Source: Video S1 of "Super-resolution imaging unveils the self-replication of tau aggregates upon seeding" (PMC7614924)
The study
The authors add recombinant tau fibrils (seeds) to cultured cells that express human tau and use mainly super-resolution microscopy of fixed cells to study the tau assemblies that form inside: their number, size, shape and location over time.

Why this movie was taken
It is the live-cell, diffraction-limited companion to fixed-cell images of tau assemblies and microtubules. The cells are HEK293 cells stably expressing human 0N4R tau with the P301S mutation and a C-terminal Venus tag. The single grey channel is Venus fluorescence, so it reports all the tagged tau, whether soluble, bound to microtubules or aggregated; no separate microtubule marker is mentioned. The cells were presumably treated with P301S tau fibrils plus lipofectamine, as in the related experiments, but the dose and time after seeding are not stated for this movie. Single panel; the printed clock runs from 0 to 199 s over 200 frames, about 1 s per frame. No scale bar is visible.

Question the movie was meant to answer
Where in the living cell are the tau assemblies, and how, if at all, do they move over a few minutes?

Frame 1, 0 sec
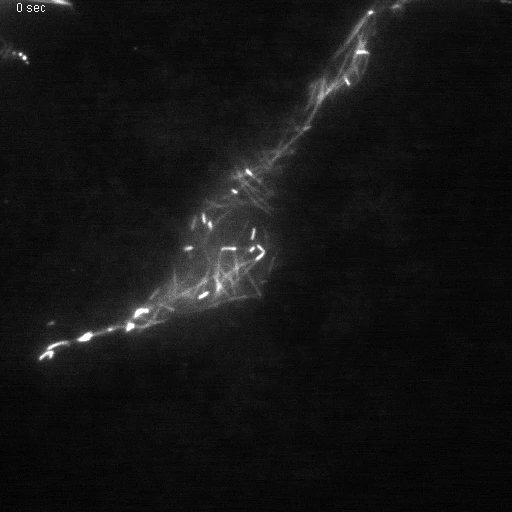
This HEK293 cell holds its tau in two visible states: a pool bound along microtubules and a set of compact assemblies. Tau normally binds the microtubule lattice through its repeat domain, and in other cells it exchanges on and off within seconds or less. P301S lies in that domain; in other work it weakens microtubule binding and makes tau much easier to convert by fibril seeds, which template soluble tau into more fibril. The seeds presumably carry no Venus, so the bright objects report the cell's own tau.

At the start, Venus-tau outlines a faint lattice of long filaments, very probably microtubules, crisscrossing the cell body and bundling into its two thin extensions. Much brighter, short, stiff-looking rods are scattered through the cell body, so aggregation is already well under way. Several rods lie along a filament or meet one at an angle, which suggests attachment, although overlap in projection could look the same. Larger and bent assemblies crowd the lower extension, perhaps where growth, clustering or trapping has concentrated them. The surviving lattice shows that aggregation has not exhausted the microtubule-bound pool.

The movie can now test whether the rods stay anchored, jiggle by diffusion, ride on moving microtubules or travel under motors.

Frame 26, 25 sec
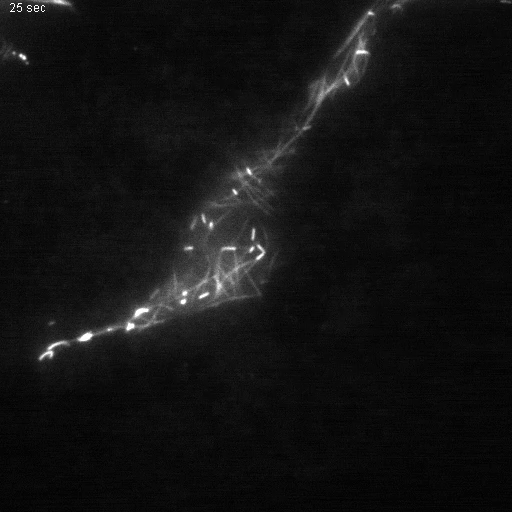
Most of the assemblies behave as if held in place. Over 25 s, nearly every rod in the cell body keeps its position, including the bent one, and the large assemblies in the lower extension do not advance. A few short rods pivot slightly, as a particle attached at one point or caged by the cytoskeleton might. The microtubule-like lattice also barely shifts, so attachment to it would explain the stillness, though crowding or sheer size could do the same.

One assembly differs. At the base of the lower extension, a Venus-tau spot absent at 4 s is visible by 8 s, brightens, then drifts only slightly; by 25 s there are two spots. Growth from soluble tau within seconds is unlikely, since seeded growth usually takes much longer, so a preformed assembly probably moved into the focal plane from above or below. The second spot could be a separated piece or another arrival. With no sustained run along a filament, motor transport is not shown.

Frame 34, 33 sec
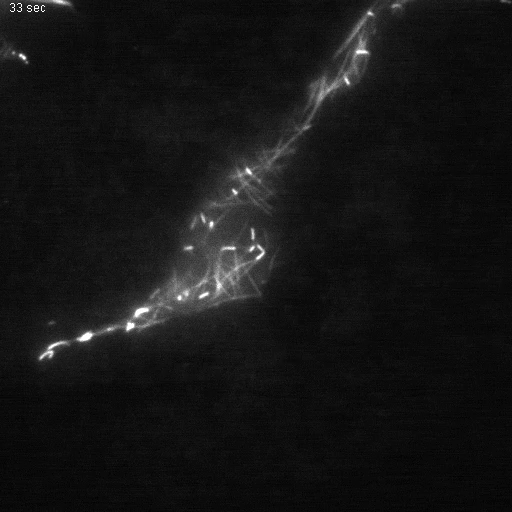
The mobile assembly at the base of the lower extension now behaves more like linked parts than two freely diffusing ones. Its two Venus-tau spots start stacked across the extension's axis; the one nearer the extension tip then swings by roughly 55 degrees around its partner, mostly by 30 s. The partner, close to a filament, barely moves. Their spacing changes little while they turn, so a joined or jointly tethered pair now seems likelier than the separate pieces or arrivals suggested earlier, though chance motion of one particle beside another remains possible. The partner nearer the cell body dims at about 29 s and has partly recovered by 33 s, probably by tilting or dipping out of focus; tau could hardly be shed and regained that fast.

The swing carries one end only slightly toward the extension, which fits thermal jostling of a loosely held particle better than motor transport. The rod right beside it stays put, as do the other assemblies and the microtubule-like lattice, so the motion is not cell-wide flow: how firmly an assembly is held differs locally.

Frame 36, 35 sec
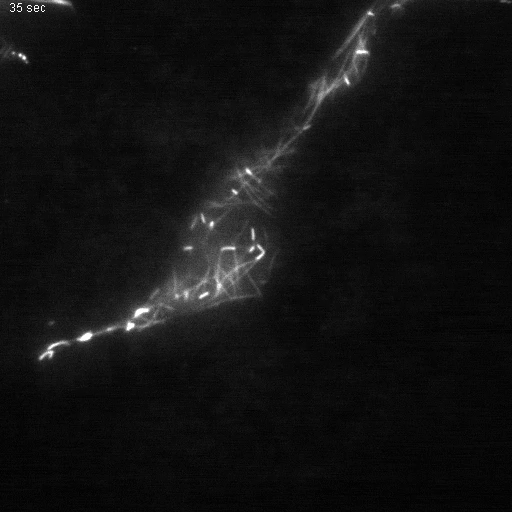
The mobile tau assembly at the base of the lower extension is probably still moving, now mainly in depth. At 33 s the partner nearer the extension tip was the brighter of the two. By 34 s it has dimmed while the other brightens, and by 35 s both are fainter, the one nearer the cell body drawn out across the extension. A linked pair see-sawing through the focal plane would explain the exchange of brightness, but the gap between the spots also starts to widen, by roughly a fifth. A pair lying flatter would look longer in this way, and so would two separate particles drifting apart, so the link remains unproven and a little less secure than before.

Bleaching or disassembly fits poorly, because one partner brightened first and the neighbouring rod hardly changes over these two seconds. The pair makes only a small sideways shift, with no directed run. The other rods, the large assemblies in the extension and the microtubule-like lattice hold still, so the looseness remains local to this assembly.

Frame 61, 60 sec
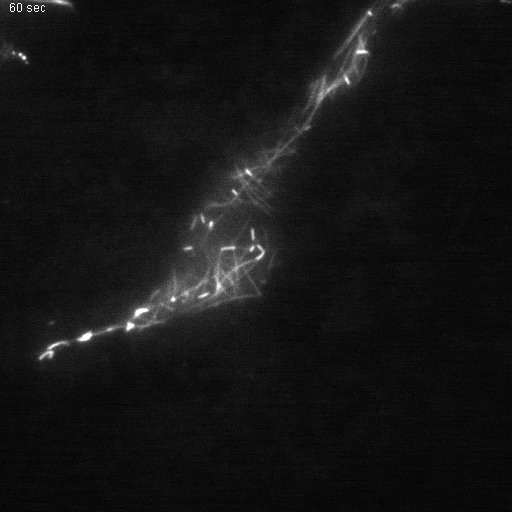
The mobile tau assembly at the base of the lower extension was still intact when it faded, because two bright Venus-tau spots are back by 43 s. That recovery supports movement through the focal plane; bleaching or disassembly would not reverse this way.

The spot nearer the extension tip then stays almost fixed through 60 s, so this end has probably become caught on the cytoskeleton, perhaps where two filaments cross. Its inner neighbour remains restless: from about 49 s a second inner spot brightens beside it, across the extension and close to where the inner partner sat before, the two are clearly stacked at 56 s, and both are dim by 60 s. The spots are also farther apart than before, by about a third or more. A rigid pair could show this only if it had been tilted in depth earlier, so the third spot and the wider gap both weaken my simple two-part pair; a caught particle next to a pivoting rod, a flexible cluster or several particles crossing focus could each explain it.

No assembly makes a directed run. The other rods and the microtubule-like lattice hold their places, so stable retention still dominates after a minute.

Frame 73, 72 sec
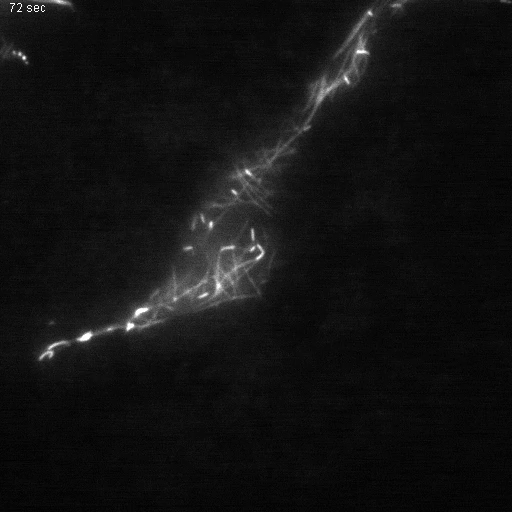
The mobile tau assembly at the base of the lower extension partly leaves the focal plane again. The inner spot, weak and flickering from 60 to 64 s, is bright by 65 to 68 s while its partner holds its position. Both dim between 68 and 70 s. The inner spot is then lost, but the one nearer the extension tip persists at 72 s, reduced to less than half its earlier signal and still in the same place. That spot therefore remains held sideways while sinking or tilting in depth, which keeps alive the suggestion that it is caught on a filament. The near-simultaneous dimming fits linked parts, although the different endings mean that separate particles in the same loose pocket of cytoplasm fit as well.

Fibril dissolution within seconds is unlikely. Bleaching does occur, since the neighbouring rod has lost roughly a third of its Venus signal since the start, but that loss is gradual and cannot explain a drop within two seconds. A faint microtubule-like filament persists where the inner spot was, so its departure did not visibly disrupt it. No assembly makes a directed run, and the other rods remain in place.

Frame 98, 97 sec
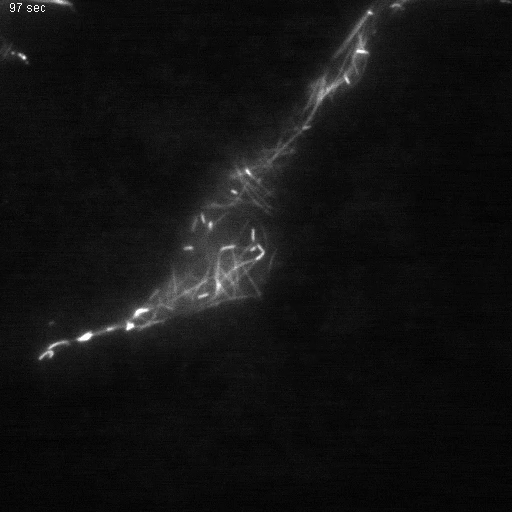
The cell's tau assemblies are almost all held in place by 97 s, because the one clearly mobile assembly has slipped out of view. Its spot nearer the extension tip lingers in the same place, slightly brighter again at 77 to 79 s, and fades into the filament signal between about 81 and 85 s. Holding one spot for so long while changing only in brightness fits a particle caught sideways and moving in depth. A faint swelling on the filament where the inner spot used to sit, at about 88 to 92 s, could be that particle just out of focus or overlapping filaments; neither spot clearly returns by 97 s.

The neighbouring rods are also losing Venus-tau signal slowly, the nearest by roughly 40% since the start. That gradual loss is probably mostly bleaching and differs from the mobile spots' changes within seconds. The rods in the cell body pivot only slightly; a longer one in the middle has tilted by nearly ten degrees. The bent rod and the large assemblies in the extension keep their positions, and most microtubule-like filaments hold still too. Retention by attachment or by a crowded cytoskeletal mesh would both explain this, and the interval shows no motor-like run.

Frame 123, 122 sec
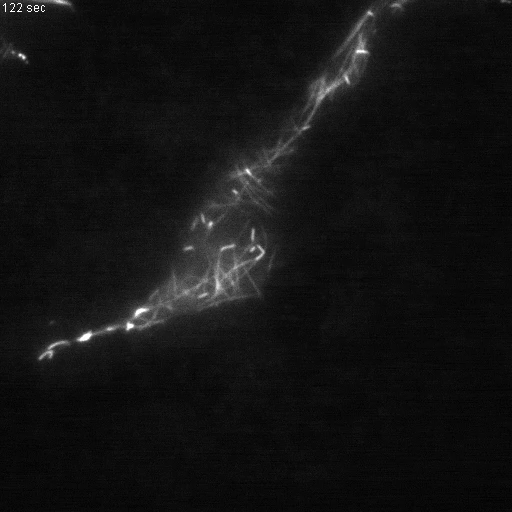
The tau assemblies remain held in place through two minutes, but the hold leaves several rods some freedom to turn. The longer rod in the middle of the cell body has now tilted by over ten degrees from its starting angle, and the short rod beside the bent assembly and a few others change angle slightly, all with little movement of their centres. Thermal jostling around an attachment point or inside a tight cytoskeletal cage would do this.

Most rods in the cell body are also dimmer. The rod low in the cell body, next to the mobile assembly's pocket, has lost about half its Venus-tau signal, and many others roughly a fifth to two fifths, in a smooth decline since the start. Bleaching is the likeliest cause, because tipping in and out of focus should make the signal fluctuate; the low rod's faster loss may add a slow shift in focus. Filaments lose less.

At the base of the lower extension, a faint signal appears among the filaments at 104 s, looks short and two-lobed until about 110 s and fades by 115 to 118 s. It lies beside the old tip-side position, so the mobile assembly may have skimmed the focal plane again, although a different particle or shifting filament overlap could look similar. The microtubule-like lattice changes little, and no assembly makes a directed run.

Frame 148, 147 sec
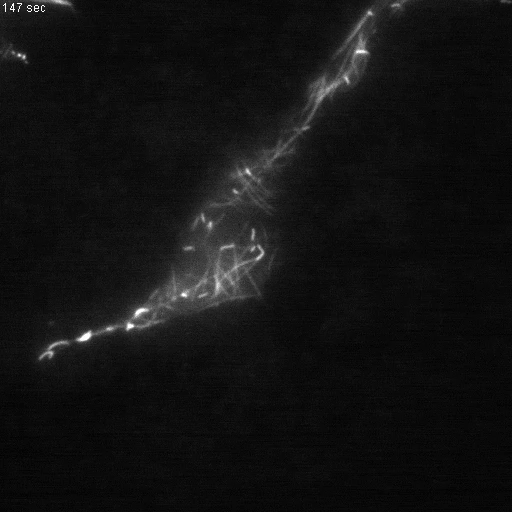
A tau assembly has come back into the focal plane in the lower cell body, toward the base of the lower extension, and it is probably the mobile one seen earlier. A faint short streak shows among the filaments at about 126 s, and two weak spots follow by 134 s. One of them flickers, then brightens strongly from 139 to 147 s, briefly drawn out along a filament at 143 to 145 s and shifting by less than half a rod's length. Brightening nearly in place points to motion in depth; fibril growth this fast is unlikely. The other stays weak and sits where the tip-side spot was held earlier, so the same two positions are occupied again. If these are the same particles, they stayed within a small pocket, loosely caged or tethered, and did not escape during the gaps. Different particles rising into focus would look the same, and filaments crossing at the weak spot may add to it.

The rod just beside them, dimmer still, keeps its place, as do the bent assembly and the large ones in the extension. The microtubule-like lattice shifts only slightly, and no assembly makes a directed run.

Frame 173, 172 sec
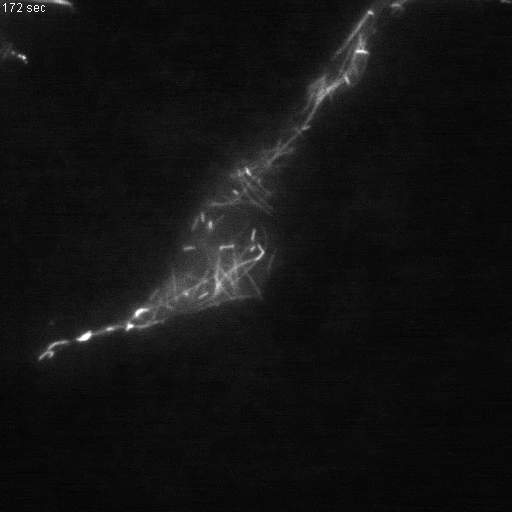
The loosely held tau assembly in the lower cell body is still moving through the focal plane without leaving its pocket. Its Venus-tau spot stays compact to 151 s, weakens from 154 s and is gone by 158 s. It returns as a short streak lying across the extension's axis, clearest at 164 to 167 s, flares as a bright compact spot at 170 to 171 s, and is weak again by 172 s. Each reappearance is within about a rod's length of the last, and the change between spot and streak fits a short rod tumbling end-on and side-on. The second, weaker spot keeps its place nearer the extension tip, is clearest as the first one disappears at 157 to 159 s, and has faded by 172 s, so two objects or two parts of one cluster probably share the pocket. Repeated returns favour a loose tether or cage over free diffusion, although several particles could look similar.

The rod just beside it tilts but does not travel, and the longer rod in the mid-cell body swings several degrees back toward its starting angle at about 168 s, with its centre nearly fixed. Nearby microtubule-like filaments bow and shift a little, so some of this turning may come from a flexing scaffold as well as thermal motion. The large assemblies in the extension stay in place, and no rod makes a directed run.

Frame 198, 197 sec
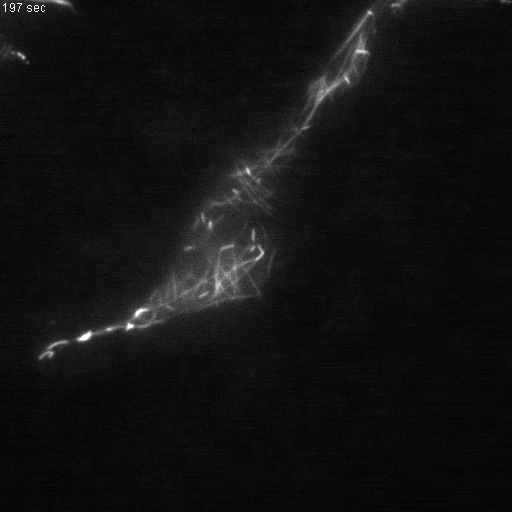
The loosely held tau assembly in the lower cell body makes one more pass through the focal plane and again leaves by depth, without travelling along a filament. Its Venus-tau spot first shifts across the extension's axis toward the cell's lower edge, by over half a rod's length between 172 and 176 s, so it still has some room to move sideways. It is compact and bright at 176 s, becomes a short slanted streak at 180 s, shrinks and dims by 184 to 189 s, and is lost by 193 s. Reversing its shift only slightly and staying within the same pocket again favours a tumbling rod in a loose cage or on a loose tether, though its identity across the gaps is unproven.

The rod just beside it stays in place. In the mid-cell body, the longer rod tilts again, by under ten degrees. A microtubule-like filament meets it near each end, as at the start, and both still do after it has turned; that persistence suggests end attachment, although overlap would look the same.

Over about 200 s, then, most assemblies stay put, many among or along filaments. The movie shows local jostling and no sustained motor-like run, but cannot exclude rarer or slower transport, or prove that microtubule binding is what holds them.

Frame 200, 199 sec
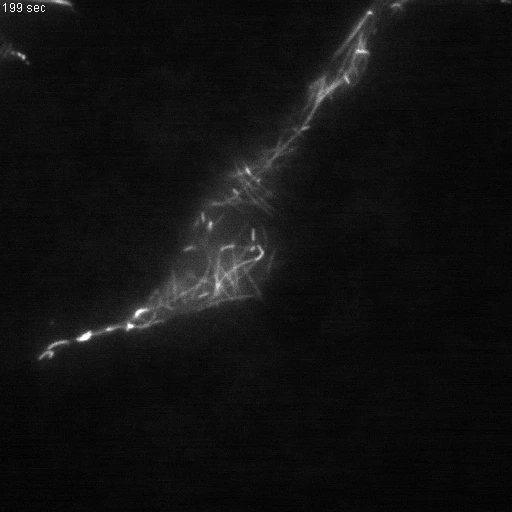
The tau assemblies do not visibly change in the last two seconds. The rods in the cell body, the bent assembly and the large assemblies in the lower extension all keep their positions, and any tilt of the short rods is no more than the small jitter seen throughout. The loosely held assembly in the lower cell body does not come back into focus, so the movie ends without showing whether it is still in its pocket.

The microtubule-like lattice is also essentially unchanged, still labelled by Venus-tau alongside the assemblies. The two tau pools therefore coexist to the end, with no visible sign that the aggregates dismantle the lattice over these minutes. Whether they do so over the hours in which seeded aggregates usually build up is beyond this recording, and a second, tau-independent microtubule marker would be needed to show what the still rods are attached to.

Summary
This HEK293 cell holds Venus-tau in two coexisting pools: a filament lattice, very probably microtubules, and compact assemblies that seeding had presumably produced before recording began. From 0 to 199 s nearly all rods, the bent assembly and the large assemblies in the lower extension keep their positions, while several rods pivot, the longest in the mid-cell body by about 15 degrees. Attachment to microtubules or caging between them would explain both the stillness and the jitter.

One assembly, or a small cluster, near the base of the lower extension is looser. It enters focus by 8 s, turns at 25–33 s, fades at 35 s and returns by 43 s. Its inner part is lost by about 71 s, but the part nearer the extension tip holds one place until about 81–85 s. A faint signal shows there at 104–115 s. A similar bright particle is in view at 139–157, 162–172 and 174–189 s, with a weak companion at the old tip-side place until about 170 s; these are probably the same parts moving in depth. No assembly dissolves visibly, and the lattice persists. Most cell-body rods dim gradually, probably mainly by bleaching.

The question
The movie answers this partly. The assemblies lie in the cytoplasm among the filaments, in the cell body and both extensions; several border a dim round region that is probably the nucleus. The frames at 0, 35, 97, 147 and 199 s show that most stay put and pivot only slightly. The 25–35, 43–81 and 139–189 s intervals show the loose one moving locally, with no sustained motor-like run. Microtubule association is plausible, and the movie cannot prove it: there is no independent microtubule marker, and overlap in projection mimics contact. Slower, rarer or out-of-plane transport would be missed in one cell over 200 s.

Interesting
1. Many cell-body rods dim more than the lattice (0 versus 199 s): most lose about a quarter to a half of their signal, and one more, while filament regions lose roughly 10–25%. The brightest assemblies in the lower extension saturate the image, so their apparent constancy says little; dimmer ones at its tip lose about 40%. Bleached tau may stay locked in rods, while microtubule-bound tau, which in other cells dwells on a site for only milliseconds (PMC9205779), is replaced from the soluble pool. I am moderately sure of the difference and less sure of the cause, because focus and diffuse background also matter. FRAP of single rods and filaments would test it.

2. Some rods meet filaments at an end or lie across them, including one crosswise in the upper extension and one in the mid-cell body that meets a filament near each end throughout, even as it tilts. They could be end-tethered or link neighbouring microtubules. Confidence is low to moderate. Two-colour super-resolution or correlative electron tomography would show contacts; depolymerising microtubules with nocodazole should free the rods if microtubules hold them.

3. One assembly stays mobile beside a steady rod. Its spots widen their spacing and a third appears at 49–57 s, so it is probably more than one rigid rod. It may lack firm attachment or occupy a gap in the mesh. I am confident that mobility differs locally, but unsure why or how many particles there are. Fast volumetric tracking with a microtubule marker would separate a tether from a cage.

